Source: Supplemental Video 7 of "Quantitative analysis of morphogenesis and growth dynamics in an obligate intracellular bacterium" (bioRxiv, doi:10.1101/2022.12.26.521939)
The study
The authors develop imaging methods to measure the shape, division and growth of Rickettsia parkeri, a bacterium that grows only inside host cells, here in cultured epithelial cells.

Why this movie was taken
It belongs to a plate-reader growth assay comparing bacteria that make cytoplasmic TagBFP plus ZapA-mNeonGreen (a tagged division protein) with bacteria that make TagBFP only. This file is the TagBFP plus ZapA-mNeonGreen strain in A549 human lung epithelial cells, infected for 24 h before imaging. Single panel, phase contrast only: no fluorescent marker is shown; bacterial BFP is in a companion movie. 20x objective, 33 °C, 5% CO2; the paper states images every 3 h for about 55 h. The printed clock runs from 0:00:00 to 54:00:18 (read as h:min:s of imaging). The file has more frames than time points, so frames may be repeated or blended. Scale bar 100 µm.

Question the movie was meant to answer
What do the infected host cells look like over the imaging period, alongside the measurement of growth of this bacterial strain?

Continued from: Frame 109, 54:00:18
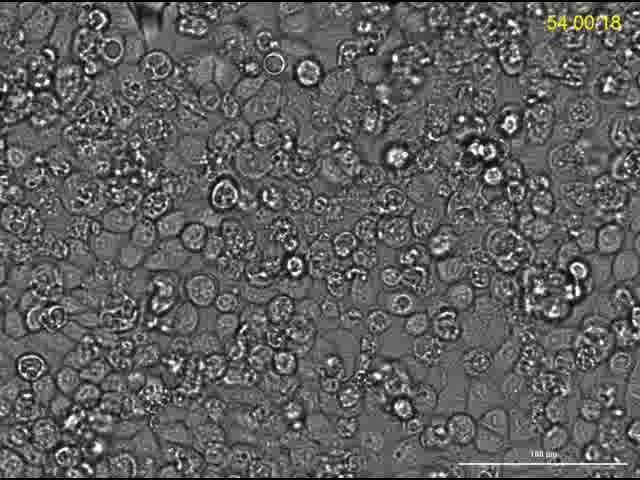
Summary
A549 cells form an adherent sheet whose living cytoplasm houses *R. parkeri*; from other work, the bacteria divide there and spread through protrusions that neighbouring cells engulf [PMC11796396]. At 0 h of imaging (24 h of infection), the hosts are flat, polygonal and joined. Through 18 h the sheet stays essentially intact, with isolated cells rounding or contracting and a few possible divisions. Rounding rises sharply at 27–30 h. By 33–36 h, large spheres give way to smaller, brighter bodies, suggesting that some cells shrink and die, although one file of rounded cells partly recovers by 39 h. Damage then advances in two steps, at 39–42 h and 45–48 h: rough, granular texture goes from under half of the field to nearly nine-tenths, and then stays level to 54 h. It comes from granular, vacuole-filled bodies, probably dying hosts whose membranes are failing, plus drifting and settled debris. At 54 h (about 78 h of infection), groups of smooth, attached cells survive among them. Host loss should therefore shrink the bacterial niche without eliminating it. Apparent bare gaps remain tentative because image compression and debris obscure flat cells.

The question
The movie clearly answers how the hosts look, and only partly answers what that means for bacterial growth. The hosts pass from a flat sheet (0:00:00, 18:00:08), through scattered rounding and shrinkage (33:00:12), to widespread granular bodies (45:00:15) and a crowded, disrupted layer with surviving groups (54:00:18). Bacteria are not visible here. In this strain's companion recording, TagBFP is near background until about 15 h, doubles roughly every 6 h between 24 and 42 h, and then rises only about 1.7-fold to 54 h. The slowing coincides with host breakdown, although video scaling, a limited niche and glow from dead cells could each contribute. The TagBFP-only recordings show a similar late rise and similar, slightly milder host damage at 48–51 h, so neither requires the ZapA tag; the paper reports doubling times of about 5.0 h (ZapA) and 5.9 h (TagBFP only). None of the recordings examined is an uninfected control, so the deaths cannot be assigned to infection.

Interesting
1. Some dying hosts appear to shrink and fragment (33–51 h), while others look swollen and granular (42–54 h). One apparent trace joins the two: a sphere holds 18 µm from 30 to 36 h, brightens and shrinks to about 16 µm, then is replaced by a swollen, partitioned 23 µm body at 42 h and a granular patch at 45 h. This favours apoptosis followed by membrane failure, though separate pathways remain possible. In endothelial cells infected with a related species, active caspase-3 appears only late, and blocking it reduces late death [PMC12341378]. Confidence is moderate that the forms differ, low on mechanism. Track single cells every 5–10 minutes with caspase-3/7 and membrane-permeability dyes, with and without caspase inhibition.

2. Hosts fail unevenly: flat groups survive beside granular bodies at 54 h, and one small cell that rounded by 9 h stayed intact, becoming an angular member of a surviving group, until 51 h. Survivors could carry fewer bacteria, be infected later or tolerate infection. Confidence is high for uneven damage, low for cause. Correlate each cell's BFP history with its fate, including uninfected wells.

3. A rounded structure 30–40 µm wide, partly encircled by a granular crescent (18–33 h), lasts over a day before collapsing around 48 h. It could be a giant cell, a cell engulfing another or a fluid-filled dome. Confidence is low. Image nuclei, membranes and junctions by confocal microscopy, comparing infected and uninfected sheets.

